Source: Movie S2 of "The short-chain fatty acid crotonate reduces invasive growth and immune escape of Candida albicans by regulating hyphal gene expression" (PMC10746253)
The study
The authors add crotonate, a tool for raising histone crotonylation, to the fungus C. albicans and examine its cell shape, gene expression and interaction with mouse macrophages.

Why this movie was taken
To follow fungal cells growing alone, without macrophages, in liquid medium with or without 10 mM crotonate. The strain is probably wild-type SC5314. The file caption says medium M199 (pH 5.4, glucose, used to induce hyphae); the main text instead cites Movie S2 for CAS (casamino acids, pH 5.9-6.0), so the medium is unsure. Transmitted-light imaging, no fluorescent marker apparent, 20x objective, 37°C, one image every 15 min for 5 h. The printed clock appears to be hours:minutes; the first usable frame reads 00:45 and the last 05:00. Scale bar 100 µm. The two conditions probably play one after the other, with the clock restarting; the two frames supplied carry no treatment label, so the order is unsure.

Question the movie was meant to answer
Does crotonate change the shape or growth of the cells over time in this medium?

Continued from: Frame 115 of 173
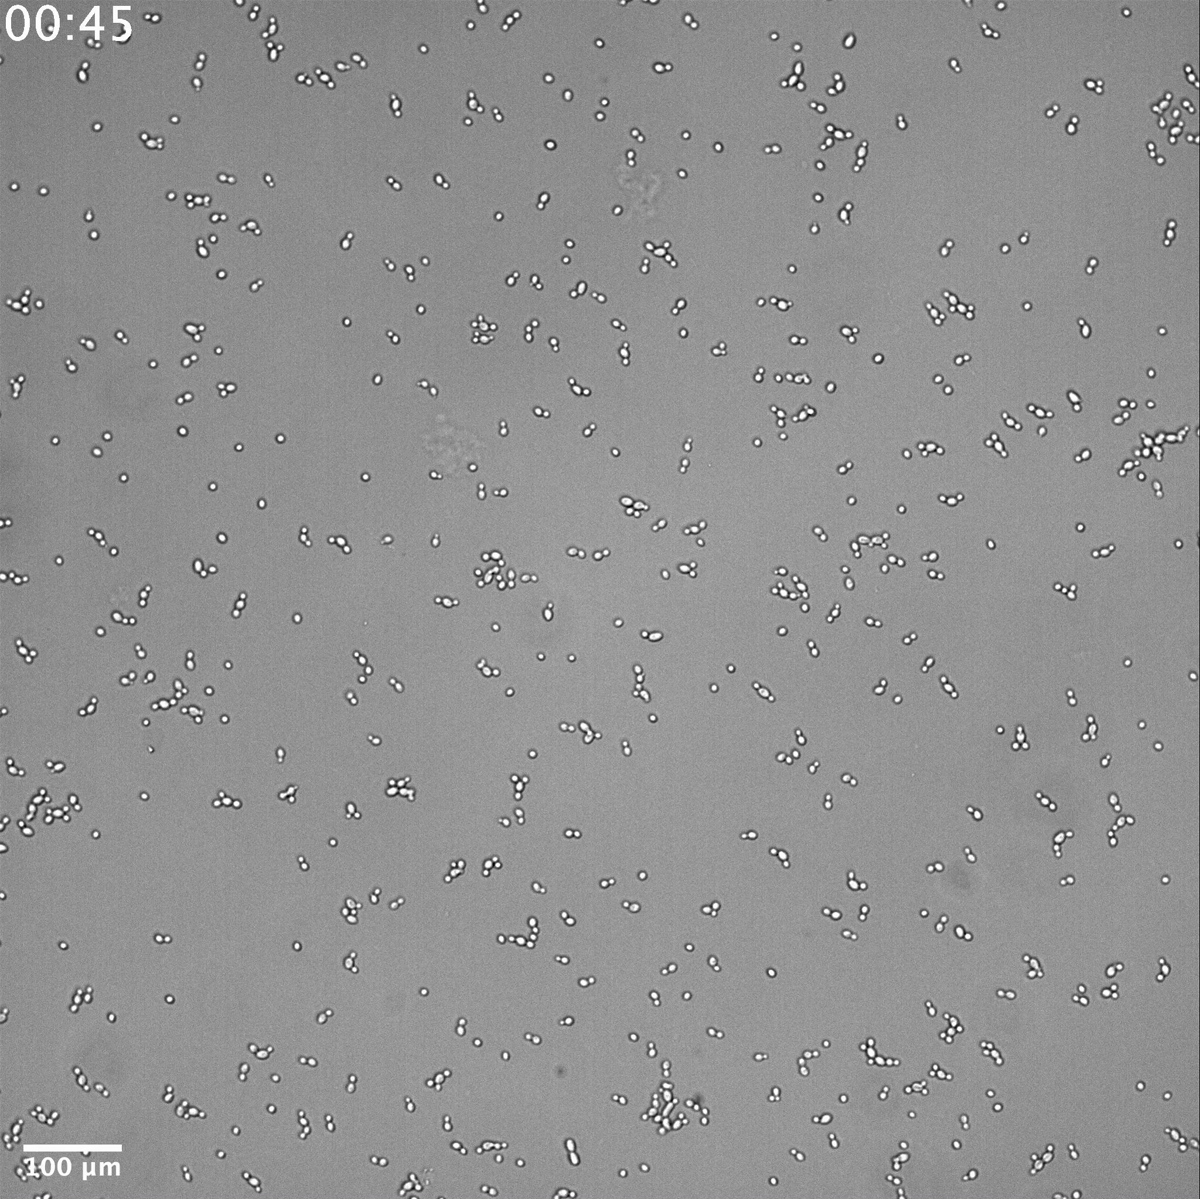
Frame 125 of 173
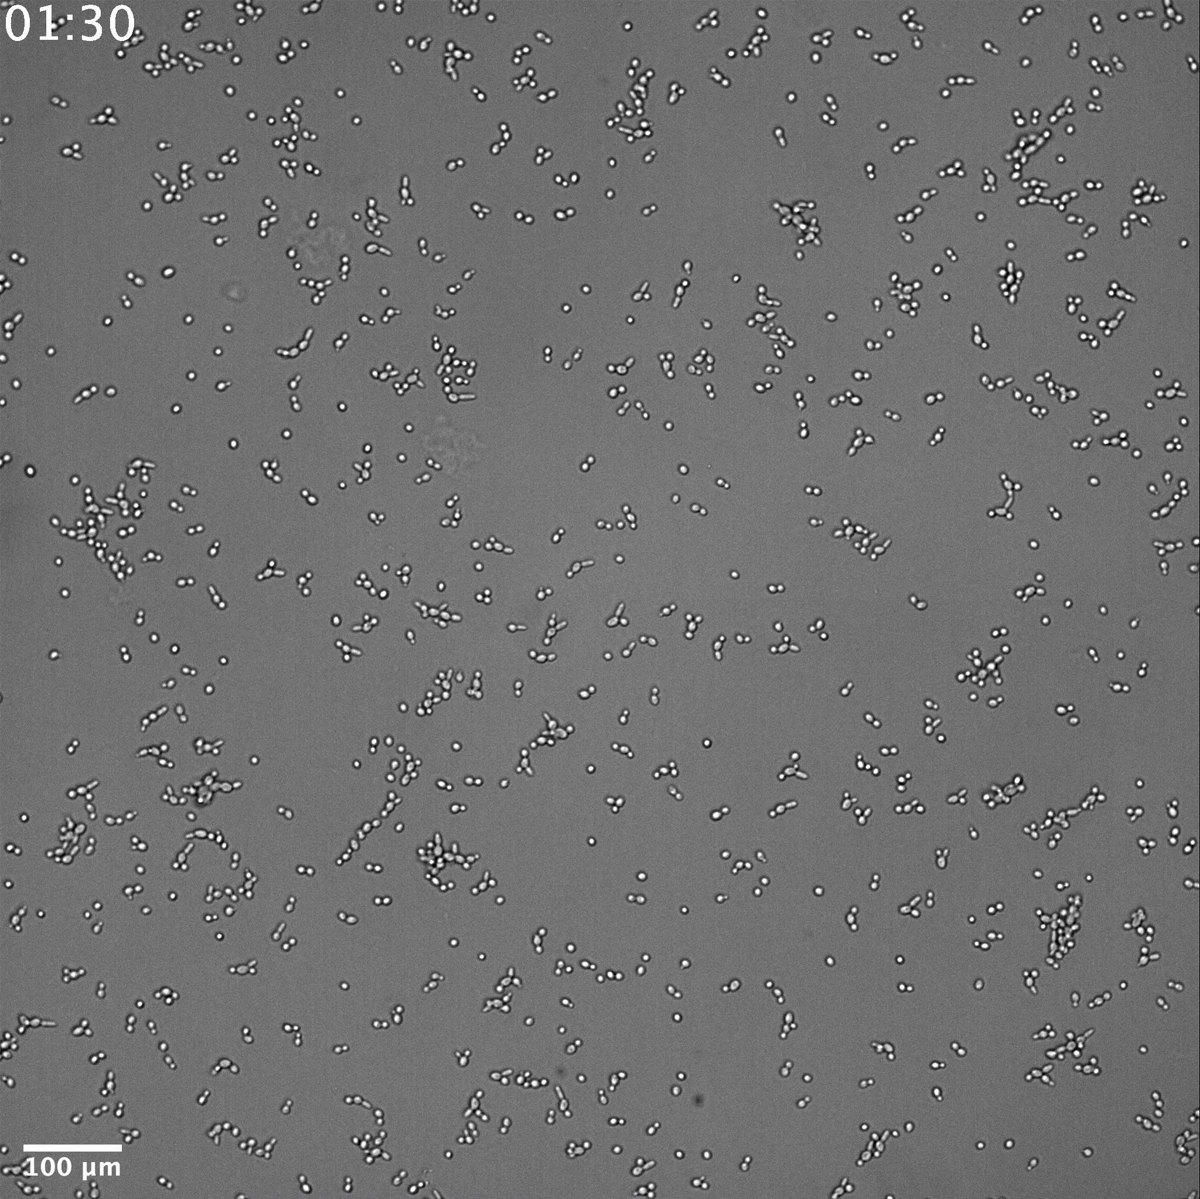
A minority of crotonate-treated cells have now begun polarized growth, so this evidence favours delayed or weakened induction over a complete block or general arrest. Elongated outgrowths are first noticeable around 01:15; by 01:30 scattered cells and cluster margins bear projections of roughly 10-20 µm, resembling the control's minority between 00:45 and 01:00. This suggests a lag of about 30-45 min so far, although most cells remain round or budding. In the responders, secretion is probably staying focused at one site for longer, perhaps as repression weakens or cytosolic pH recovers through Pma1 activity. The projections are stouter than the control's but too short to separate germ tubes from elongated, pseudohyphal buds.

Unlike the control, where over a third of the small regions compared already kept their cell pattern in place between 01:15 and 01:30, the treated cells do not anchor: almost nothing stays put between time points. Some gather into larger groups while mostly still yeast-shaped, so long hyphae are not needed for clustering. Because they shift, individual lengths cannot be followed, and the apparently higher cell number could reflect budding, settling or drift into view.

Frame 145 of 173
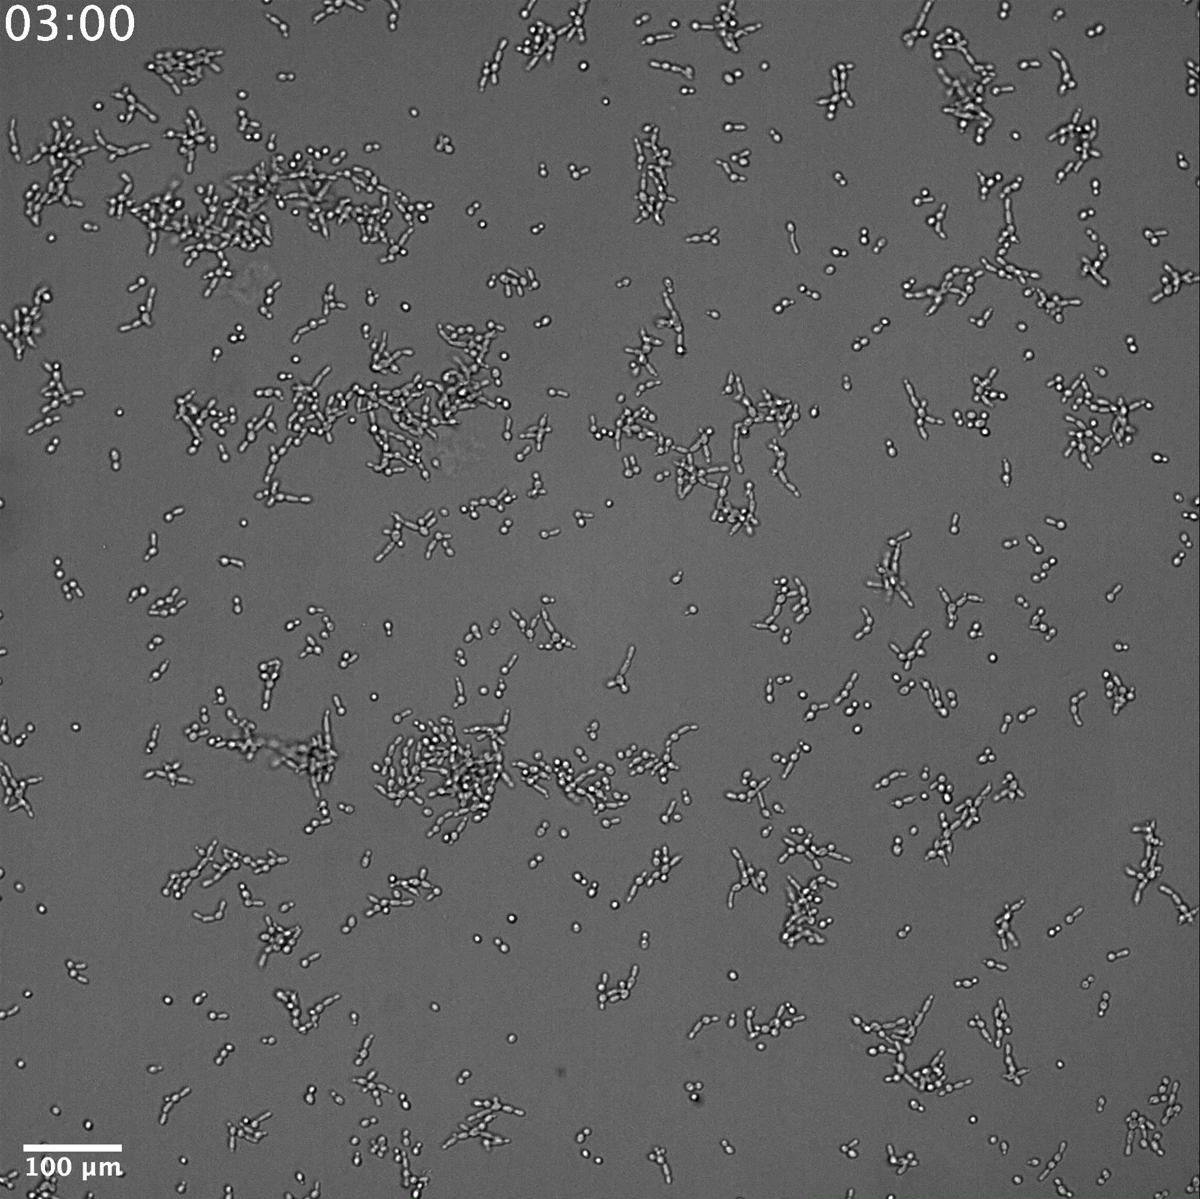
With crotonate, the cells now polarize widely but weakly, so the treatment does more than delay germination. From 01:30 to 03:00 outgrowths become common, yet most reach only about 15-30 µm and a few about 40 µm, implying roughly 0.1-0.3 µm/min against 0.5-0.75 in the control. The gap widens with time: the treated cells resemble the control at 00:45-01:00 when at 01:30, but only the control at about 01:15 when at 03:00, so slower or shorter-lived extension adds to the late start.

Many outgrowths are short and stout, and some form branched chains with apparent waists between elongated cells. This suggests a pseudohyphal-like state, in which buds elongate but still separate at constricted necks, although septa are unresolved. Ume6 is needed to extend germ tubes into hyphae, and when its expression fails, germ tubes stop short and return to yeast growth [PMC3075580], so partial activation of the hyphal programme is plausible; the energetic cost of acid stress could also slow tips.

Many cells remain round or budding. Groups stay mobile and drift together into loose rafts, probably held by surface adhesion and incomplete daughter separation rather than long entangled hyphae; the control's cells were anchored long before this clock time.

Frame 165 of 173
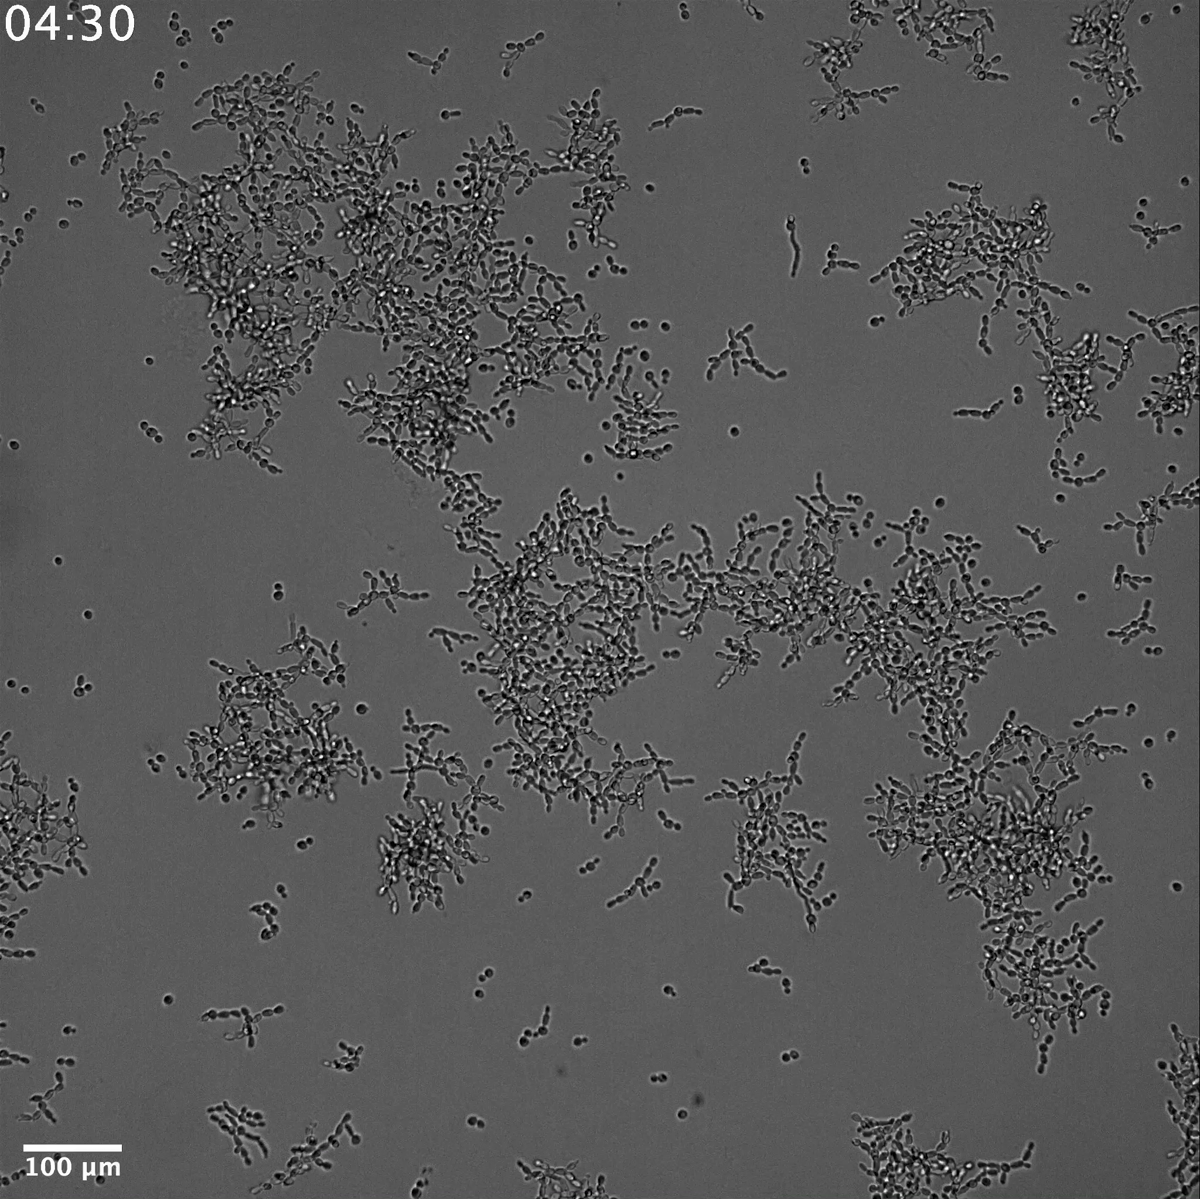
With crotonate, the cells keep growing but channel much of that growth into budding, building branched chains instead of long hyphae. By 04:30 isolated groups span roughly 40-70 µm and consist of successive oval or elongated cells with repeated waists, each typically about 10 µm long, many chains ending in short, rounded cells. Waists are already visible at 03:15-03:45, so the focus shift at 04:00 sharpens the pseudohyphal-like pattern but did not create it. Probably each bud elongates briefly, then growth spreads around its surface as mitotic Cdc28-Clb activity rises. Attachment suggests weak Ace2-driven septum degradation after division.

Such growth argues against general arrest or severe energy shortage; crotonate more probably limits persistent polarity, through chromatin or upstream signalling. Fine projections in some clusters could be late germ tubes, or blurred cells out of focus.

Drifting groups meet and merge into large rafts by 04:00-04:30, while buds add cells. Branching and adhesion probably hold them, so aggregation persists without the control's long interlacing hyphae. Only a few raft regions have begun to stay in place; most groups still shift every 15 min. Scattered round cells and pairs remain.

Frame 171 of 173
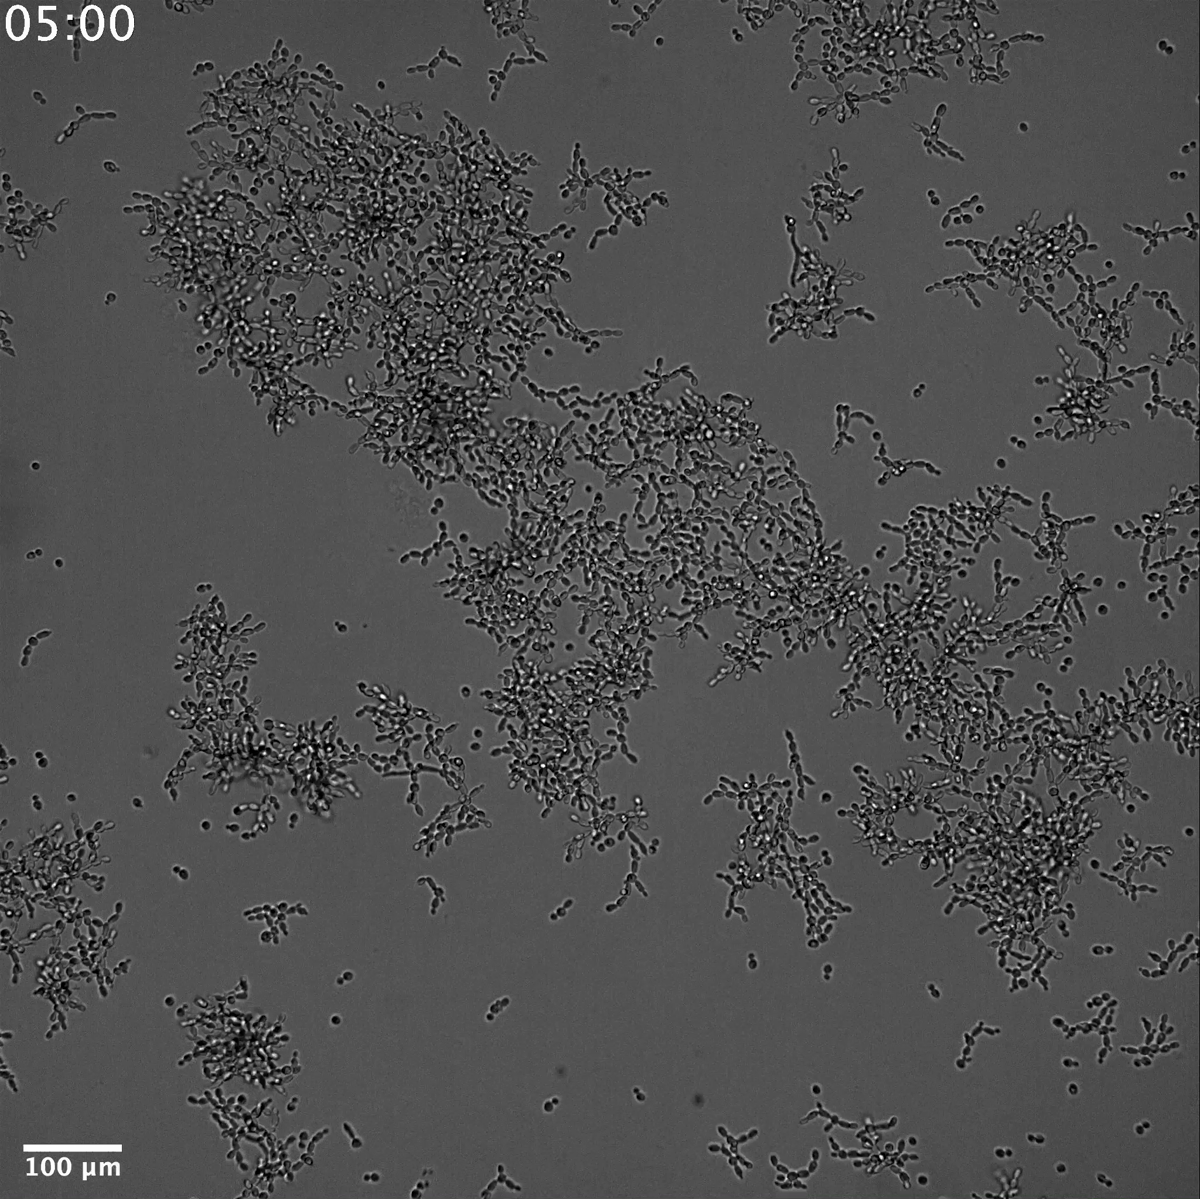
Crotonate-treated cells end the 5 h still growing mainly as branched chains of oval cells with repeated waists, so the long-hyphal programme has not caught up. Free groups still span about 40-70 µm, whereas many single filaments in the control had reached 60-100 µm by 03:45. The typical cell in the chains stays about 11 µm long and 1.7 times as long as wide through 05:00, so the form is stable rather than drifting toward rounder yeast. Fine processes at some cluster edges could be true germ tubes.

The rafts reorganize mostly by movement. The narrow bridge between the two largest is gone by 04:45, while a looping chain of cells still joins them farther along; by 05:00 groups have filled the gap and the rafts meet along a broad front, tens of micrometres in 15 min and too fast for growth. Parts of the raft edges stay in place meanwhile, so links within rafts resist drift while peripheral groups swing or slide.

Crotonate thus probably alters growth form more than viability. Other short-chain fatty acids also inhibit germ tubes, only partly through acidification [PMC6586901], so comparing another weak acid at matched pH, and measuring histone crotonylation, would help separate chromatin effects from cytosolic acidification.

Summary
*Candida albicans* filaments when inducing cues lift Nrg1 repression and hold secretion at one tip; otherwise buds round up and divide. Crotonate could shift this balance through histone crotonylation, or as a weak acid through cytosolic pH or metabolism.

In the untreated control (M199, pH 5.4), a minority of cells bore short projections at 00:45. Germ tubes became common by 01:15-01:45, then extended at about 0.5-0.75 µm/min, many reaching 60-100 µm by 03:45. Meanwhile the cells stopped drifting and were largely anchored by 02:15. New outgrowths, some of them oval and waisted, and crossing filaments turned the clusters into a nearly continuous mesh by 05:00.

With 10 mM crotonate, cells were almost all yeast at 00:45. Scattered projections appeared by 01:15-01:30, and by 03:00 outgrowths were common but mostly only 15-30 µm. From 04:00 to 05:00 growth went mainly into branched chains of oval cells with repeated waists, gathered in rafts that kept drifting. Crotonate thus probably delayed polarization, then limited its speed or persistence, without stopping growth.

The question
The movie answers largely yes for shape. Crotonate-treated cells began polarizing some 30-45 min later (compare the two 00:45 frames, 28 and 115), and formed short, pseudohyphal-like chains (145, 171) where the control made long filaments (68, 85). Both title cards (frames 1 and 88) give SC5314, Medium 199, pH 5.4, 37°C, differing only in crotonate, which settles the medium. Growth continued, but biomass and division rate cannot be compared, because cells drift, overlap and leave focus. One field per condition shows no replication here; the companion CAS movie shows the same contrast, whereas in RPMI plus serum crotonate-treated cells still made long filaments and a mesh. The effect therefore depends on the medium: a stronger cue, or less uncharged acid if that medium is nearer neutral, could explain it. Septa are unresolved, and shape cannot separate crotonylation from acid stress.

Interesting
First, control cells anchor as they germinate, while crotonate-treated cells keep moving. The share of the field that stays in place over 15 min rises in the control from under a tenth at 00:45-01:00 to over four-fifths at 02:00-02:15, but stays below a tenth with crotonate to 05:00. In CAS, treated cells are also less fixed; in RPMI plus serum, where they filament, they anchor. I am sure of the difference, not its cause: missing hyphal adhesins, shorter cells, or different disturbance of the well. *ALS3* and *HWP1* reporters with a controlled-flow detachment assay would test this.

Second, treated cells form large rafts without long hyphae, so adhesion or incomplete separation may suffice for aggregation. The rafts are clear; their cause is not. Gentle flow, chitinase treatment, and *als3* or *hwp1* mutants would separate attached daughters from adhering neighbours.

Third, some round cells and pairs never visibly filament in either condition, and with crotonate they lie scattered beside chain-forming groups at 05:00. They could be dormant, dead, differently committed or newly released daughters. I am sure they exist, not that they are one population. Viability dye and lineage tracking, followed by transfer to fresh inducing medium, would distinguish these.

